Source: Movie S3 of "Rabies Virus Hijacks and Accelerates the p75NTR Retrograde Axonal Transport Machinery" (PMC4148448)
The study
The authors use live imaging of mouse embryonic (E12.5-13.5) dorsal root ganglion (DRG) explants to study how rabies virus (RABV) interacts with axon tips and travels along axons, in comparison with nerve growth factor (NGF) and in relation to the neurotrophin receptor p75NTR.

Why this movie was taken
To follow single virus particles at the tips of DRG axons. Explants were grown on glass for about 48 h, then fluorescent virus was added; fields were filmed within up to 2 h. Green is EGFP fused to the viral phosphoprotein P, marking virus particles. Grey is bright field, showing the cells and their processes. Green was imaged by TIRF (100x lens), which lights only a thin layer at the glass, so the signal depends on a particle's distance from the basal surface. Single panel, one frame per second, clock printed from 0 to 69 s. Scale bar 5 µm. No receptor label is shown. The caption mentions an arrow.

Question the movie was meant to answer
How do individual virus particles behave at the axon tip over time, in position and in brightness?

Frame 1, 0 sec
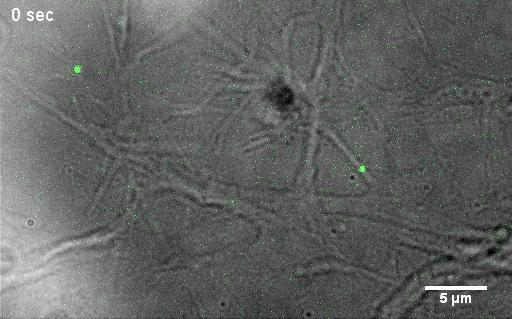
Sensory axons from an embryonic DRG explant have spread over the glass as a mesh of thin, crossing processes, and a few rabies virions have already settled among them. Growing axons of this kind explore with fine, actin-driven protrusions and carry surface receptors, p75NTR among them. Rabies is an enveloped virus whose glycoprotein can bind p75NTR. In other work, bound virus enters by clathrin-mediated endocytosis and is hauled toward the cell body by dynein inside endosomes (PMC6070286); one study, using a surrogate virus carrying rabies glycoprotein, found acidification mainly on arrival there (PMC4963122). The experiment asks what comes before that transport: whether a particle at an axon tip stays put, drifts along the membrane, or is taken inside.

EGFP-P sits within the virion, so each compact spot is probably one particle or a small cluster. One bright spot lies near the far end of a slender process that leaves the branched, dense structure mid-field, the sort of place where virus would first meet an axon. Another lies apart from any obvious process and may be stuck to the glass, making it a useful comparison. A much fainter spot sits along a neurite bundle. Both bright particles must be close to the glass, since TIRF lights only that layer. A single frame cannot separate attached from internalised virus, so later movement or dimming will matter.

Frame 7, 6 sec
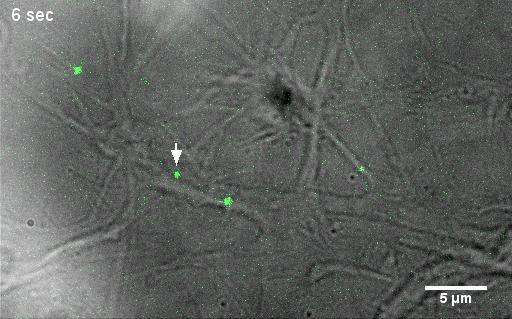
Virus particles along the axons are probably moving up and down relative to the glass, because they can't gain or lose EGFP-P within a second, yet their signals rise and fall that fast. The arrowed particle, barely detectable at 2–3 s, shines brightly at 4 s beside the neurite bundle, then shifts only a few tenths of a micrometre. It may have ridden a flexing protrusion or membrane down into the TIRF layer, or just landed from the medium. The faint particle on the bundle flares, vanishes at 3–4 s and returns by 6 s as one of the brightest, about 0.4 µm from where it was, so its earlier faintness probably reflected height. If it is the same particle, it stayed near the axon.

The particle at the slender tip dims without leaving, while the one apart from the processes stays bright throughout, which argues against a field-wide lamp or focus change. None shows sustained transport, and internalisation remains undecided.

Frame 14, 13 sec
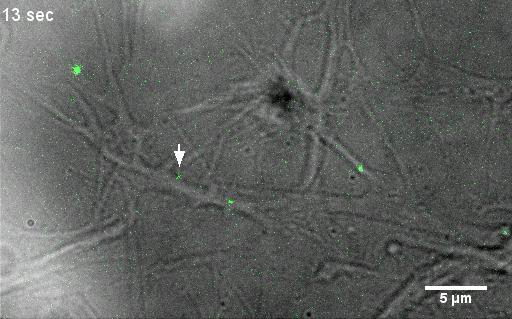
The arrowed virion is probably tethered to a membrane or fine protrusion that lifts off the glass and settles again. It is bright until 7 s, fades through 8–9 s, is almost undetectable at 10–12 s and returns weakly at 13 s, only about 0.3 µm from its 6 s position. A virion loose in the medium would usually diffuse micrometres in that time, and bleached EGFP-P would not recover so readily, so detachment or bleaching fits poorly.

The bundle virion goes through its own, faster cycle: it drops out for a single second at 8 s, is back at 9 s, dips again at 10 s and stays visible from 11 s while the arrowed one is still nearly dark. The tip virion brightens to a maximum at 9 s, then dims somewhat without leaving its place, and the isolated one stays bright. Each axon site therefore seems to move vertically by itself, plausibly through actin-driven membrane motion, as the surrounding neurites visibly flex. Neither particle beside the bundle makes a directed run. Reversible dimming alone cannot be read as uptake, since surface-bound and newly internalised virus could both rise and fall this way.

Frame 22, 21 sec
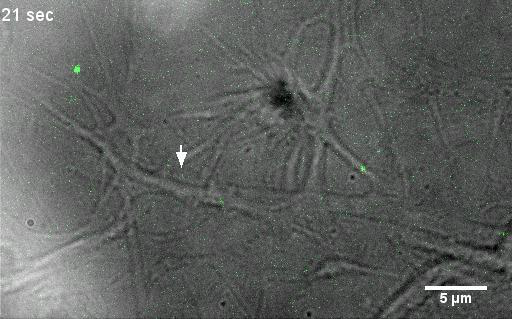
The virion on the neurite bundle shifts along the axon while it rises and falls, probably carried by flexing membrane or a slow flow beneath it. It is bright at 14–16 s, when it has moved about 0.3 µm, then drops out abruptly at 17–18 s. A faint spot reappears from 19 s and by 21 s lies about 0.7 µm along the bundle from the 13 s position, in the same direction. If this is the same particle, it averages roughly 0.1 µm/s. Moving rabies particles in other peripheral axons averaged about 1 µm/s (PMC6070286), so this is far too slow for a typical dynein run. The direction of the cell body can't be judged here.

The arrowed virion again runs on its own schedule, recovering to its best at 17 s, just as its neighbour is lost, then weakening and disappearing at 21 s after a drift of no more than 0.4 µm. This second dark phase fits continued tethering to a mobile protrusion, but a single dark frame can't exclude release or uptake. A much fainter particle across the bundle flickers into view at 16–17 s, so probably another virion sits there, mostly too high to be lit. The tip and isolated particles persist, so these losses are local.

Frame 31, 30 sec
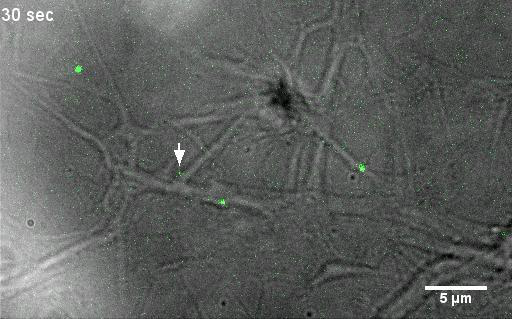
The arrowed virion has stayed attached, or at least confined: it reappears at 22 s, only a second after seeming lost, and is still there at 30 s, weak but visible and within about 0.3 µm. The axons around it are rearranging. A straight process from the dense structure becomes distinct by 26–27 s and meets the bundle beside the virion. It has probably swung or tightened into place, though a change in its height could also make it clearer. The virion may be held on this process or at its junction with the bundle.

The bundle virion brightens by 23–24 s, vanishes at 27 s while the arrowed one persists, then returns at 28 s and is bright at 30 s. It makes no net progress along the axon over these seconds, so its earlier shift was not the start of steady transport; a brief displacement with flexing membrane fits better. The tip virion dims to 25 s and then brightens strongly in place by 30 s. The faint particle across the bundle shows again at 22 and 25–26 s near where it flickered before, so it too is held rather than passing through. Repeated recovery favours vertical movement on a flexible axon, but uptake remains unresolved.

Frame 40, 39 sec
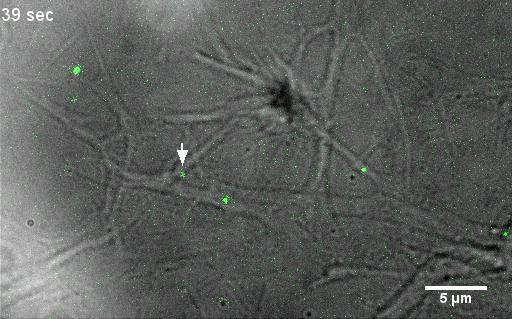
The arrowed virion stays close to the glass through this interval. It is weak at 30–32 s, strengthens at 33–34 s, dips at 35 s and is again clear at 38–39 s, drifting only about 0.3 µm. The straight process next to it moves more: its lower end sweeps sideways, meeting the virion around 36–37 s and lying on its other side by 39 s, when the process is also fainter, perhaps because it has tilted or changed height. If the virion were firmly fixed to this process it should have been carried along, so my suggestion that the process holds it is weakened. A finer protrusion, or the junction with the bundle, is more likely.

The bundle virion steps back about 0.4 µm along the axon between 30 and 31 s, undoing part of its earlier shift, which suits a flexing membrane better than a motor working one way. It dims to about half at 33 s as its neighbour brightens, and has recovered by 34–36 s. The tip virion dims but stays with its process, while a particle on the thick neurites strengthens by 39 s. The faint particle across the bundle flickers at 36–38 s, slightly nearer the bundle's far end than before. These unsynchronised changes still point to local height differences. No virion makes a transport-like run, and uptake remains undecided.

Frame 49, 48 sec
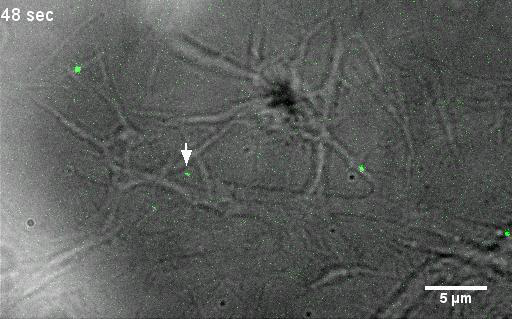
The arrowed virion probably lies closest to the glass so far in this interval, yet it is briefly lifted clear with its tether intact. It strengthens to a bright, compact spot at 44–45 s, almost vanishes for one second at 46 s, returns at full brightness at 47 s and is at about half by 48 s, roughly 0.4 µm from its 39 s position. A loss and complete recovery within two seconds fits movement out of and back into the TIRF layer far better than bleaching or lasting acid quenching of EGFP after uptake.

The axon is remodelling around it. A thin second arm becomes distinct beside the straight process from about 44 s, making a fork that reaches toward the bundle; it may be a new branch or an existing protrusion coming into focus. The virion lies between the arms, so an unresolved filopodium or thin membrane sheet may hold it.

The bundle virion fades by 42 s, is back at 43–44 s, and is lost or barely traceable from 46 to 48 s as the bundle flexes. It could be raised, released or internalised. The faint virion across the bundle is now detectable in most frames and lies nearly 1 µm from where it flickered at 25–26 s, so it is creeping slowly and settling toward the glass. The tip and isolated virions persist, so these changes remain local.

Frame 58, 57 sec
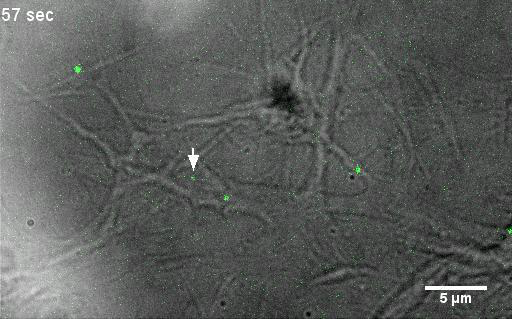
The arrowed virion is probably still tethered, but it is now sinking out of the lit layer in a graded way while it drifts sideways. It is bright at 49–50 s, then loses brightness almost every second until it is gone at 56 s, and shows weakly again at 57 s, about 0.6 µm from its 48 s position and toward the second arm of the fork. Since about 40 s it has crept some 0.06 µm/s, or roughly 3 µm/min. Viruses riding actin flow on cell protrusions elsewhere move at about 2 µm/min (PMC2518865), so actin flow or the swinging arm could carry it without a microtubule motor. A fade over several seconds is also what uptake from the basal membrane could give, though the return at 57 s shows it was not yet final.

The bundle virion returns at 49 s, holds its position and peaks at 56 s, just when the arrowed one is lost. Its recovery argues against my suggestion that it had been released. The second arm now reaches the bundle beside it, perhaps pressing this site toward the glass. The virion across the bundle also strengthens, most clearly at 52–56 s, while still creeping.

Elsewhere, a thick process from the dense structure swings and fades from view, so it lifted or retracted. Another process becomes visible close to the isolated virion, which does not move, supporting attachment to glass.

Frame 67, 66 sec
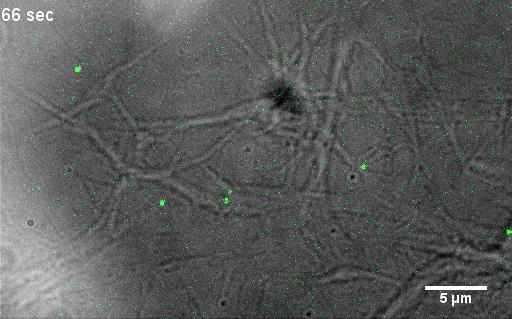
The arrowed virion has left its tether site, been taken inside, or moved higher than the lit layer. It is dark at 58 s, gives one last faint signal at 59 s about 0.3 µm from its 57 s place, and is not seen there from 60 to 66 s, longer than any earlier dark phase. The gradual weakening before this final loss fits uptake or lifting equally well. A faint spot also appears beside the fork's second arm at 62–63 s and a brighter one next to the bundle virion at 66 s. If these are the arrowed particle, it covered about 3 µm in 7 s, roughly 0.45 µm/s and several times its earlier creep, which motor transport or arm movement could explain. The gaps leave their identity open.

The virion across the bundle comes fully into the lit layer, rising from 59 s to a steady bright spot by 61–62 s. It was already there, weak and creeping, while the arrowed virion was still visible, so it cannot be that particle released. Its brightening is a descent toward the glass.

The bundle virion almost disappears at 64 s and is bright from 65 s, again a reversible loss. The tip virion shifts about 0.5 µm as its process moves, so it probably rides on the axon, while the isolated one stays fixed.

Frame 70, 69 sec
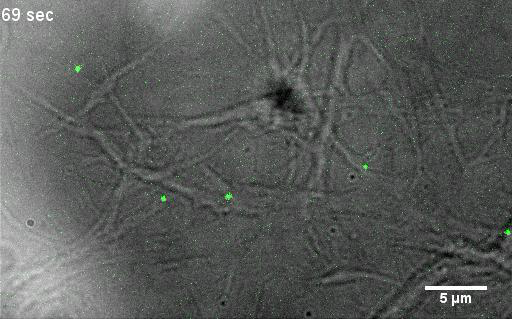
The two virions beside the bundle either came together or one left the TIRF layer. At 66 s they were about 0.8 µm apart, the upper one is at most a faint trace at 67 s, and from 68 s a single bright spot lies between their former positions. Nearby neurites shift at the same time, so flexing membrane could have brought them together, and which particle remains can't be told.

The virion across the bundle is at its brightest at 67 s and moves about 0.3 µm further toward the bundle. This continues a slow creep, about 2.5 µm over the last minute at close to 0.04 µm/s if the earlier flickers are the same particle. That matches virus carried by actin flow on cell protrusions in other work (about 2 µm/min, PMC2518865) and is some twenty-five times slower than rabies moving along axons (about 1 µm/s, PMC6070286). No process can be made out carrying it. The tip virion keeps its place within about 0.1 µm, and the isolated one stays fixed.

Over the 69 s, virions near axons linger or creep and repeatedly dim and recover, each on its own schedule, probably as flexible membrane lifts and settles. The arrowed one is the exception in not returning to its site. No clear transport run appears, and uptake can't be separated from surface attachment.

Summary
Rabies virions on or near DRG axons stay confined or creep slowly while moving into and out of the thin layer lit at the glass. EGFP-P within a particle should not change within a second, so reversible dimming probably reports height as flexible membrane lifts and settles. The arrowed virion appears clearly at 4 s, is almost lost at 10–12 s, recovers by 17 s, disappears at 21 s and returns at 22 s. It is bright at 44–45 s, nearly vanishes at 46 s, is fully bright again at 47 s, then fades step by step from 50 to 56 s. It shows faintly at 57 and 59 s and is not seen at its site from 60 s, having drifted about 1.8 µm since 4 s. The bundle virion cycles on its own schedule, shifts back and forth by a few tenths of a micrometre, and by 68 s one spot remains where two lay at 66 s. A third virion, across the bundle, flickers faintly from early on, creeps about 2.5 µm and becomes steadily bright only from 61–62 s. The virion at the slender tip stays with its process. The isolated one moves hardly at all and keeps its brightness to within several per cent, so the other losses are local rather than lamp, bleaching or focus changes.

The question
The movie answers this partly. In position, virions near axons linger or creep; the arrowed one moves about 3 µm/min over 40–59 s and the one across the bundle about 2.4 µm/min overall. In other cells, viruses carried by actin flow on protrusions move at about 2 µm/min (PMC2518865), whereas rabies moving along peripheral axons averages about 1 µm/s (PMC6070286), so this is probably membrane or actin motion before long-range transport. In brightness, they are repeatedly lost and regained, best seen for the arrowed virion at 7–13 and 45–47 s and for the bundle virion at 26–30 and 44–49 s. The two show no correlation, which favours local vertical movement. The arrowed virion's graded fade and lasting loss would fit uptake, as would lifting. In the companion films of NGF and of virus with p75NTR at axon tips, marked particles also creep slowly, dip and recover; the NGF particle is finally lost, so a single dimming is not proof of entry. Its fate is open: it may have been internalised, lifted, released, or moved along the fork's second arm (62–66 s). Without a membrane, receptor or pH marker, the movie cannot separate surface-bound from internalised virus, and it does not test p75NTR.

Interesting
1. The arrowed virion was not carried along when the straight process swept past it at 36–39 s. It may be held by a finer filopodium or a membrane sheet between the fork's arms. Confidence is moderate that the visible process is not its tether, low for what is. Membrane and actin labels, with actin inhibition, would test this.

2. The arrowed virion and the one across the bundle creep along the bundle in the same direction at similar speeds, while the bundle virion does not follow. Actin flow in unresolved protrusions could carry both. Confidence is low to moderate, because which way the cell body lies is unknown and neurites also swing. Actin speckles filmed with the virus, and a block of actin flow, would tell.

3. The bundle virion peaked at 56 s as the second arm reached the bundle beside it, while the arrowed virion vanished. Contact between processes may press some sites toward the glass and lift others. Confidence is low, from one coincidence. Two-angle TIRF or interference imaging could measure height directly, and a surface-only quencher would show whether the lost virion was still outside the cell.

